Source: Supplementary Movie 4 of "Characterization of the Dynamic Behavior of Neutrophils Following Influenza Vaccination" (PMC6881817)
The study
The authors inject UV-inactivated influenza virus (strain A/Puerto Rico/8/34) into the mouse footpad and use intravital 2-photon microscopy of the draining popliteal lymph node, with cell tracking, to study how neutrophils behave there.

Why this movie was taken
It is part of the time course of neutrophil motility after vaccination. Neutrophils from a CK6/ECFP donor (light blue) were transferred into a non-fluorescent recipient mouse. Green is fluorescein-dextran injected intravenously (blood vessels), red is CD169-PE antibody (lymph node macrophages), and darker blue is second-harmonic signal (collagen). The text places the imaged area in the paracortex. The caption gives 30, 75 and 135 min post-vaccination; the first frame is labelled "0 - 30 min", and the last frame shown has no time label. The movie is probably successive segments in one panel, so breaks in time are likely; this is not stated. The frame interval of this movie is not stated. Scale bar 20 µm.

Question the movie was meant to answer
How do neutrophils move in this part of the lymph node, and does their movement differ between the time periods filmed?

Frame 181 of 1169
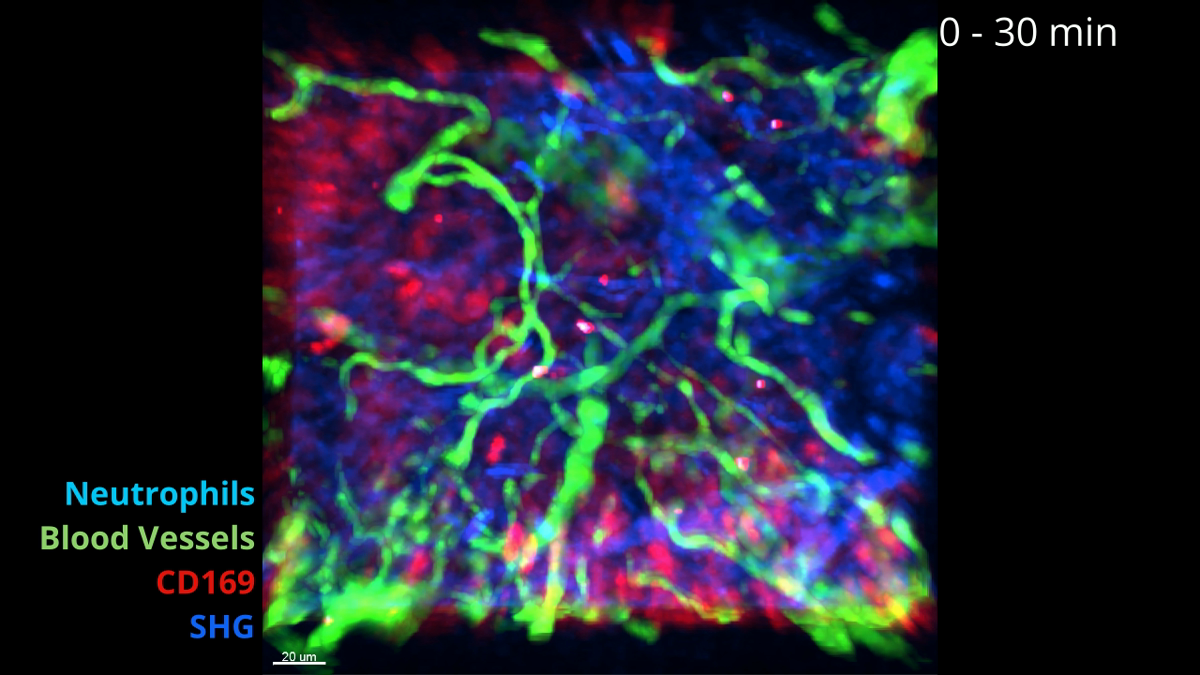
The lymph node paracortex is a T-cell zone threaded by blood capillaries and high endothelial venules, the usual entry route for circulating lymphocytes. Lymph from the footpad arrives separately through the sinuses, where CD169-positive macrophages capture virus and particles. After vaccination, macrophage-derived signals can recruit neutrophils, which may come by blood or lymph and then crawl through the tissue. The experiment asks how the transferred neutrophils move here and whether that changes over the first hours.

In this early window the vessels appear patent and largely intact: dextran outlines a continuous branching tree, from trunks roughly 10 µm wide to fine capillaries, with only a few hazy patches that could be deeper vessels or slight leakage. CD169 label is patchy, forming cell-sized clusters beside the vessels and toward the tissue margins, although diffuse signal may be background. Collagen, seen by second harmonic, forms a sparse set of discrete fibres; the broad haze around them, strongest on one side of the field, may be tissue background rather than dense collagen.

Unambiguous ECFP neutrophils are scarce. A handful of compact bodies, about 4–8 µm across, lie along or between vessels and combine CD169 signal with other channels; they may be neutrophils carrying antibody, or autofluorescent cells or debris. This suggests little infiltration so far, but one frame cannot show motility.

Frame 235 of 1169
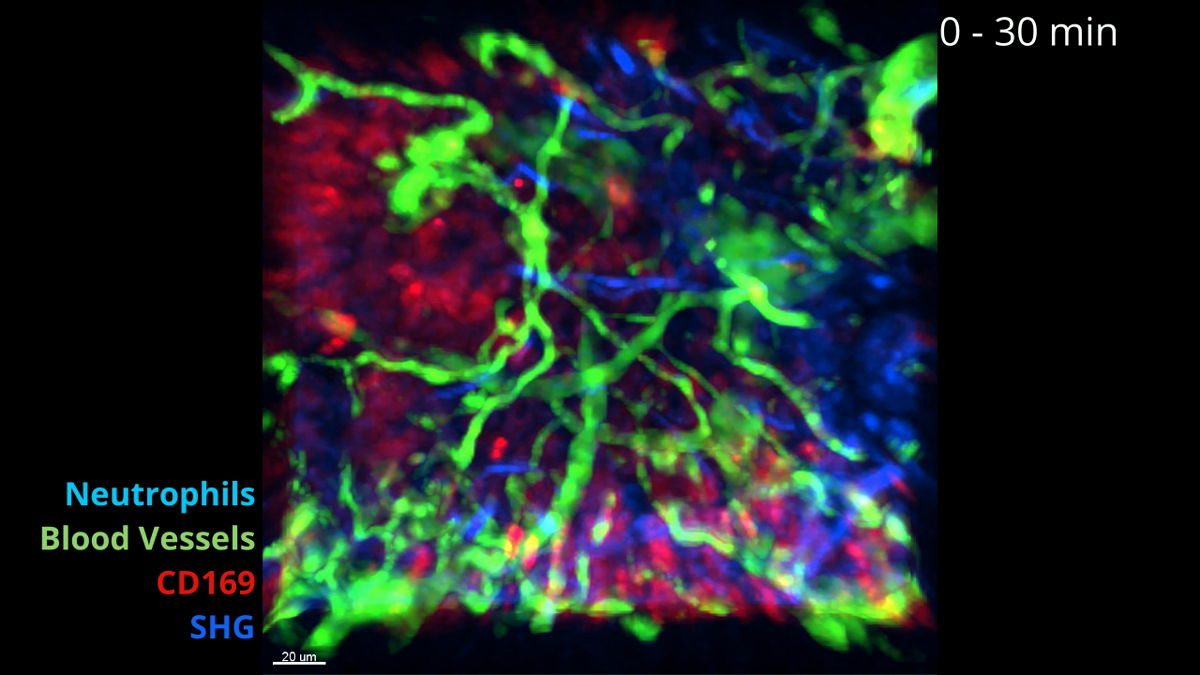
The node's vessels stay open, but one of them starts to spill dextran. Where the upper vessel bends into the arch, bright buds appear around frames 205–211, and by frame 235 they form a lobed patch about 35 µm across while the arch beside it narrows and frays. Neighbouring collagen fibres keep their place and brightness, so a change of depth is an unlikely cause. Plasma escaping and outlining, or entering, the cells around the vessel is probably the best reading. In other inflamed tissue, vessel walls open briefly at single sites, and neutrophils gather there (PMC5976979). Filling of a hidden side vessel, or local laser injury, could look similar.

No neutrophil with clear ECFP signal can yet be followed in the paracortex. The compact bright bodies noted earlier appear at a different place in almost every view, some with a streak to one side, and do not form tracks. I would therefore withdraw my suggestion that they might be neutrophils: they are more likely transient debris or detector artefacts, although very fast cells cannot be excluded. The broad haze in the collagen channel fades evenly while the fibres persist, as bleaching background would, so collagen itself is not being lost.

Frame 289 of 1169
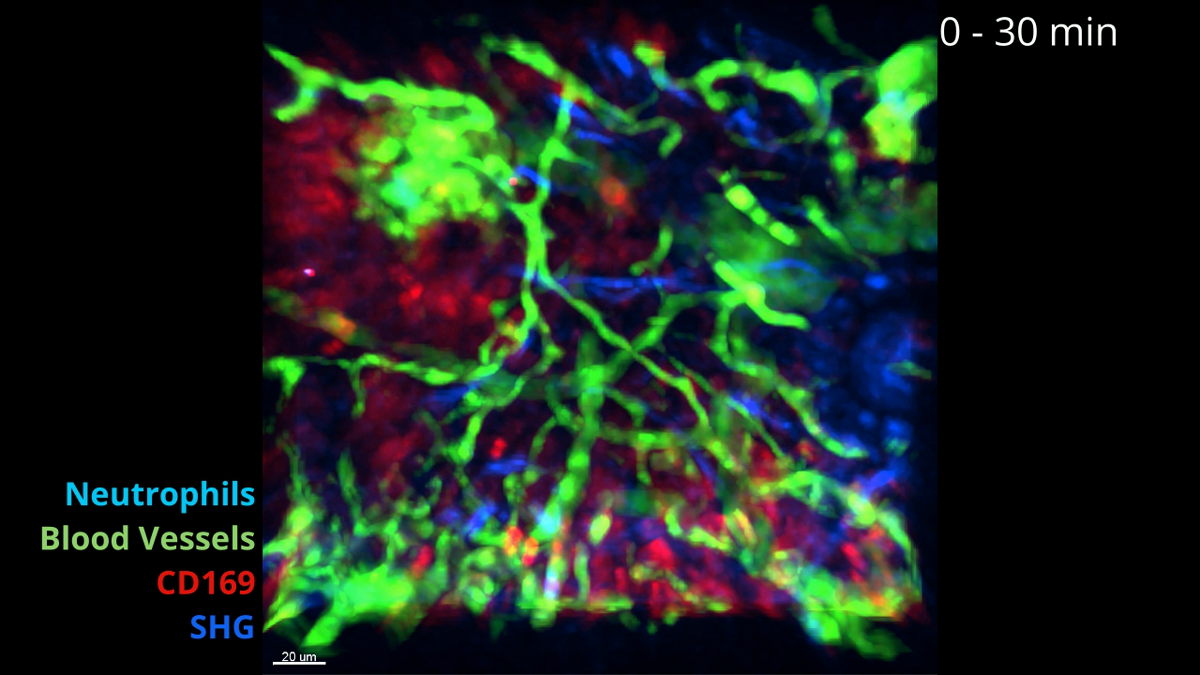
The leak at the vessel bend enlarges, and the first recognisable neutrophils appear inside it. The dextran patch beside the central trunk grows from about 35 to 60 µm across, mostly between frames 253 and 271; its outline softens and cell-sized lobes fill its interior. Collagen fibres beside it do not move or dim, so plasma probably escapes here and outlines or enters local cells; a deeper vessel bed coming into view is a poorer explanation.

Within the patch, a body with ECFP-like signal forms from about frame 259, reaches roughly 9 µm across by 271 and is elongated at 289. No collagen fibre lay there before, and the body changes shape between views, so it is probably one or two neutrophils that arrived by this vessel, although whether they are inside or outside its wall cannot be seen. An opening in the vessel and neutrophil entry at the same spot would fit a local extravasation site, but the movie does not show which came first in cause.

Capillary filling also fluctuates: the trunk's upper segment breaks and fades around frames 253–262, then reconnects. With the fibres fixed, briefly interrupted flow is more likely than a depth shift.

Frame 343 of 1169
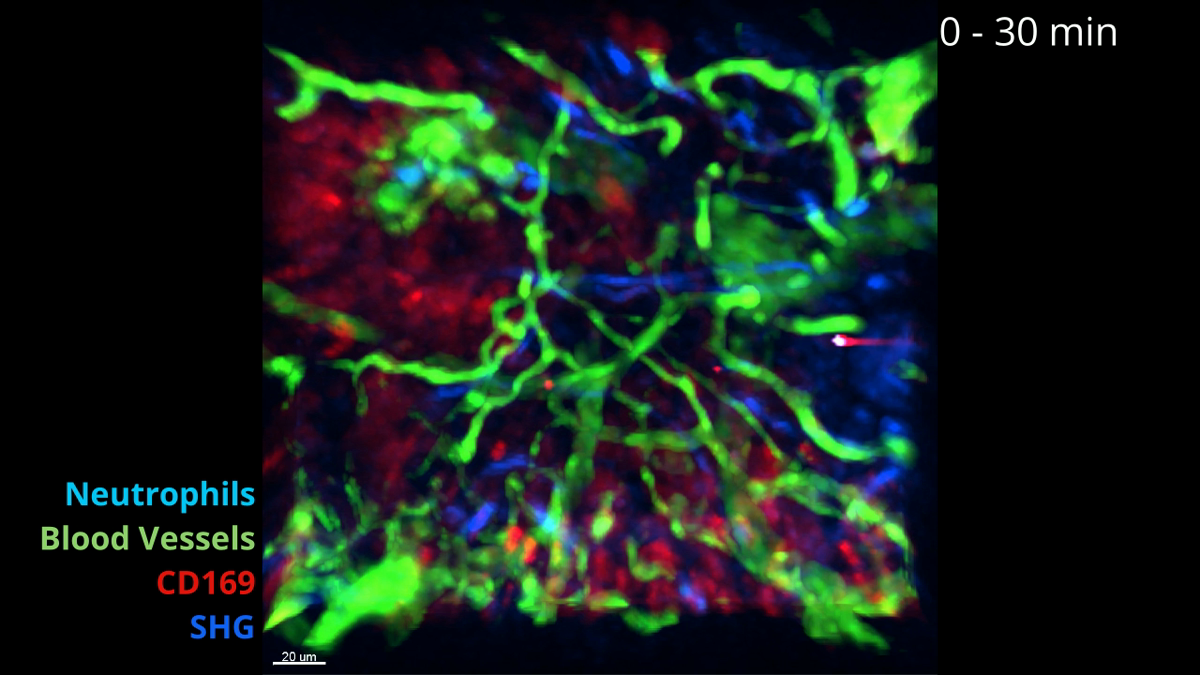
Neutrophils now accumulate at the leaking vessel and one can be followed crawling elsewhere. In the dextran patch, two ECFP-bright bodies at frames 295–301 become three or four by 325 and about five by 337, and another settles beside a short collagen fibre from 325. They change shape and position while the fibres stay still, so collagen overlapping dextran cannot account for them. Entry through this vessel is the likeliest source.

Near the node margin, a single neutrophil moves from the edge of a large dextran-filled structure into darker tissue around frames 313–319 and travels on to the end of a short vessel. It covers about 23 µm between frames 313 and 343, while a nearby collagen fibre moves less than 0.5 µm. If the views of this segment fill the labelled 30 min evenly, that is roughly 4–5 µm per minute. It has probably just left the blood, though its crossing of a wall is not resolved.

The dextran patch dims and breaks into lobes, mostly after frame 316, as would follow if the wall resealed and plasma was cleared or taken up. An oblique vessel breaks into beads as an adjoining upright segment fills over roughly 20 µm, probably blood flow shifting between small vessels.

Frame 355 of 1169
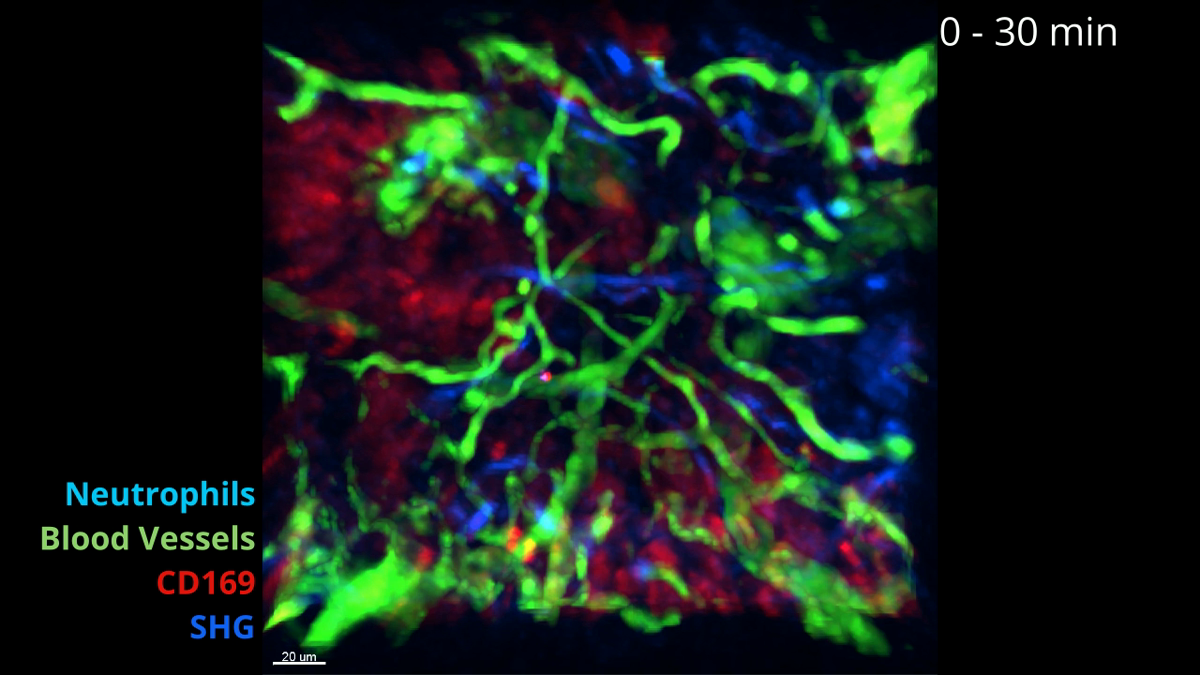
The neutrophil near the margin finishes its approach and rounds up against the end of the vessel. Its compact body, about 7–8 µm across, moves another 6–7 µm over this interval while the nearby collagen stays within a fraction of a micrometre, so this is genuine crawling followed by an apparent pause. Whether it adheres to the vessel or merely lies over it cannot be resolved. A second ECFP-like body beside a neighbouring vessel hardly moves.

The neutrophils in the dextran patch stay bright and change shape: a joined pair separates into a rounded cell and a longer one stretched toward the collagen fibre at the trunk. As the dextran around them thins, they become easier to see rather than weaker.

Among the vessels, the arch between the patch and the trunk has dwindled to beads, a thin capillary roughly 20 µm long becomes visible from the central fork, and the upright segment that had lengthened now thins. Since the collagen is steady, flow through these small vessels is probably being interrupted and rerouted, although slight depth changes cannot be ruled out for the finest ones.

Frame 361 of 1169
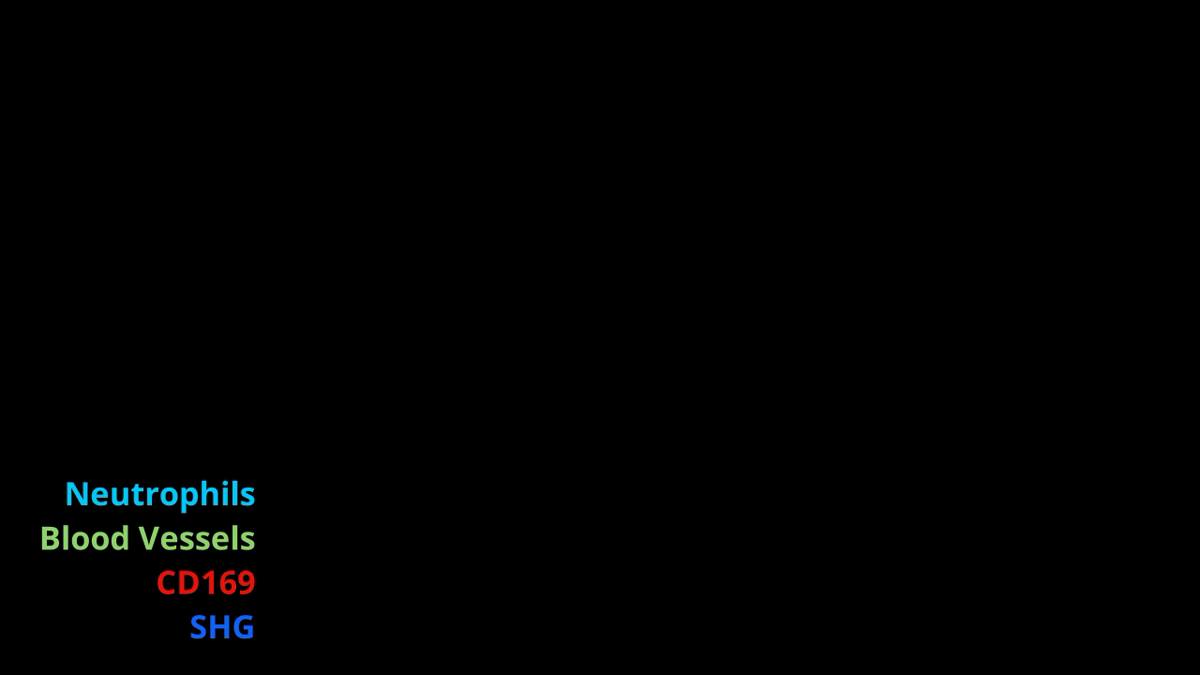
The tissue itself shows no change here: vessels, collagen, CD169-positive cells and the neutrophils look the same in the last two tissue views, and then all signal and the time label vanish at once. Lost perfusion could not erase dextran, antibody, ECFP and collagen second harmonic together, so this is almost certainly the end of the 0–30 min segment.

In this first window, the paracortex therefore goes from having no recognisable neutrophil to roughly ten, most of them around the vessel that leaked and near the marginal vessels. One crawled more than 20 µm to the vessel beside which it now rests. Another ECFP-like patch, roughly 8–10 µm across, overlaps the lower part of the central trunk; it could be a neutrophil in or against the vessel, but signal mixing with dextran would look similar. Infiltration has begun, but there are too few tracks to give a typical speed. Because the break hides an unknown time, any cell seen afterwards cannot be assumed to be one of these.

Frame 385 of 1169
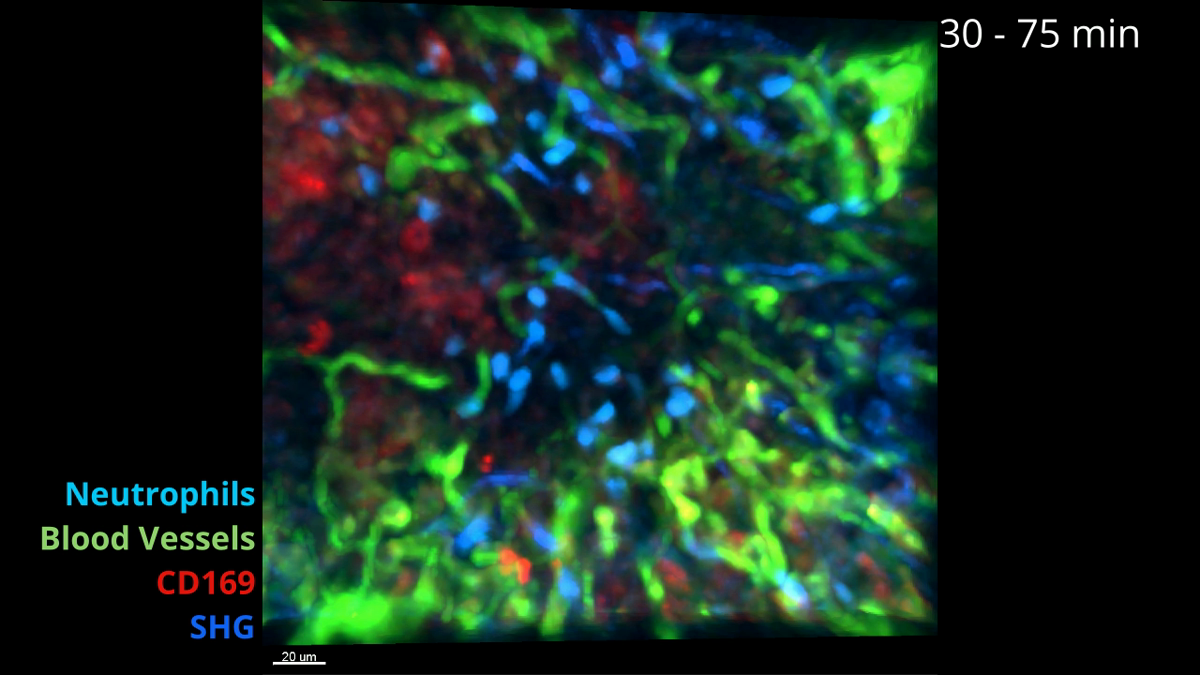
Neutrophils are now plentiful in the node: about 50 compact ECFP-bright bodies, mostly 7–12 µm across, are visible where the first segment ended with roughly ten. The label now reads 30–75 min. The collagen fibres, upper vessel and CD169-positive cells lie within a few micrometres of their earlier places, so this is the same site and the rise reflects recruitment during or just before the break. Many neutrophils lie in the dark, vessel-poor tissue between two vascular beds, several cell widths from any dextran-filled vessel, so they have probably left the blood. Arrival by lymph is possible, but in other work lymph-borne neutrophils mostly stayed in the sinuses (PMC8231499). Others touch vessels and could be exiting, crawling along the wall or still inside.

The arch and central trunk now hold dextran along only about a third of their former outline, while the lower bed stays well filled, which suggests reduced flow in this capillary tree as well as some loss of tracer.

Rounded and elongated neutrophils coexist, some with a tapered end. That suggests polarised, crawling cells, although one view shows no displacement and the thinnest streaks may be collagen. CD169 signal forms a broad, diffuse zone with a few bright cells, where neutrophils are sparser. Mixed dextran and CD169 signal in the denser bed may mean uptake by macrophages, or simply overlap in depth.

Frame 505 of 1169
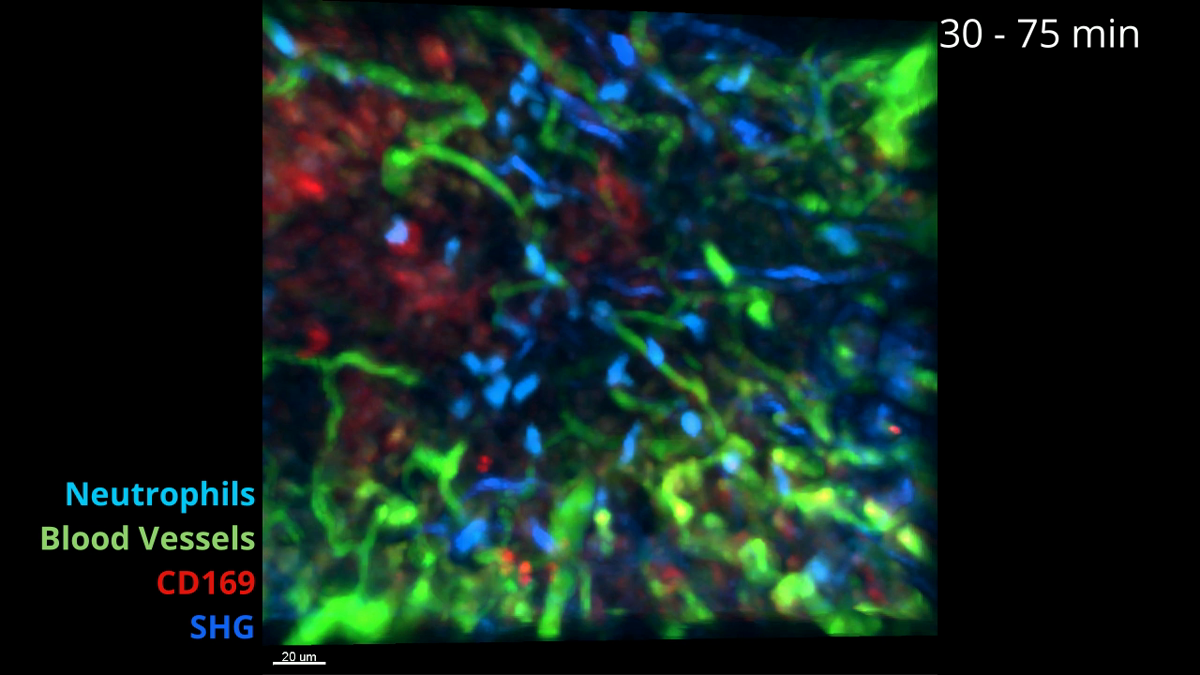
Neutrophils in this part of the node are now clearly motile. Most ECFP-bright bodies in the vessel-poor tissue change position relative to one another, while the long collagen fibre and central CD169 patch stay put, so sideways drift cannot explain the rearrangement. A typical tracked cell ends about 5 µm away after five successive views, and cells switch between round, elongated and bent shapes, as expected of actin-driven amoeboid crawling. Around frames 425–445 several line up end to end, then separate, and I see no strong shared direction or growing swarm.

One thin streak I suspected was collagen disappears by frame 425, so it was more likely a stretched neutrophil. Conversely, some bodies near the lower vessels hardly move and may be collagen or resting cells.

Near the CD169 zone, one body shifts roughly 10–15 µm from a vessel end to overlap a CD169-positive cell, possibly making contact, or merely lying at another depth. The marginal vessel loses most of its dextran around frames 420–460, while the arch begins to fill again and a roughly 60 µm oblique vessel appears. Because the collagen scaffold is steady, flow switching between small vessels is more likely than a depth shift.

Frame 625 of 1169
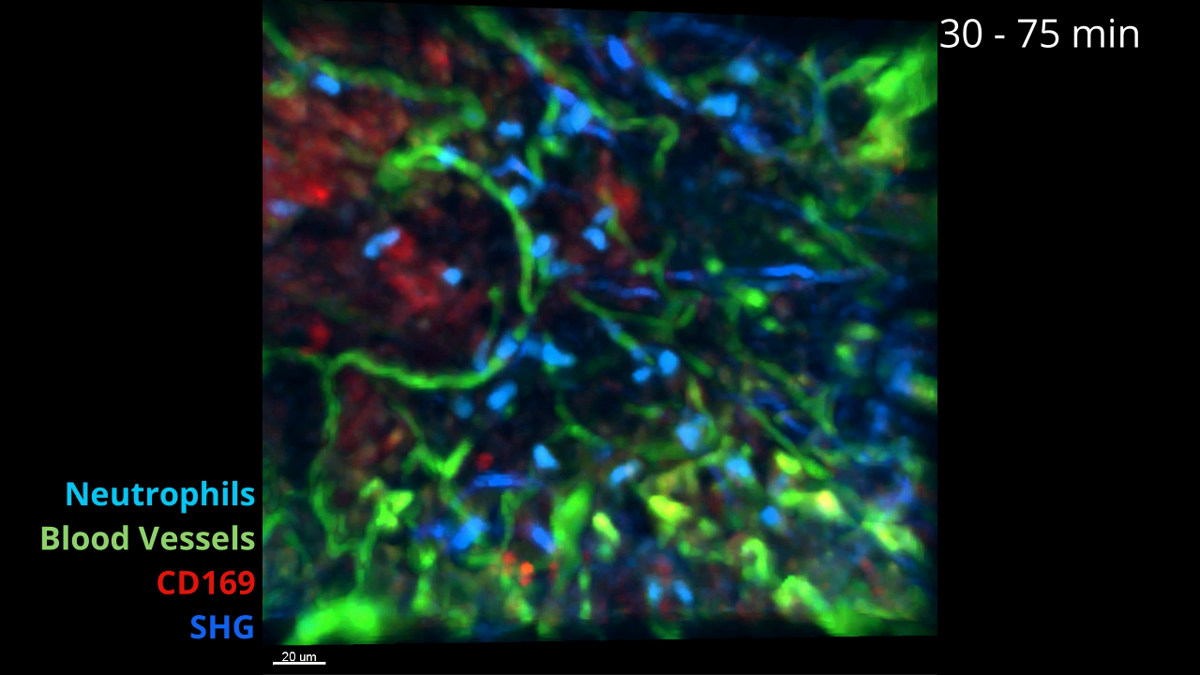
Neutrophils in this area now show two behaviours side by side: most keep crawling while a few stay put. Three or four cells near the end of the marginal vessel remain loosely grouped until about frame 585, some lying elongated and parallel, then separate by frame 625. The group never grows, which argues against a swarm there.

In the CD169 zone, the body I noted touching a macrophage stays beside it throughout and then elongates. That strengthens the case for sustained contact, perhaps adhesion or sampling of captured virus, though this view cannot show whether the membranes meet. A second neutrophil nearby rounds up and hardly moves after frame 545. Others appear on or beside the arching vessel, either inside it, on its wall or passing at another depth.

The marginal vessel's visible length grows by about 45 µm until it nearly meets the arch, and the arch itself fills further, while the oblique vessel thins. Dextran is returning to paths that were filled in the first segment, and nearby collagen is steady, so restored blood flow is the likeliest cause; new vessel growth is implausible this fast.

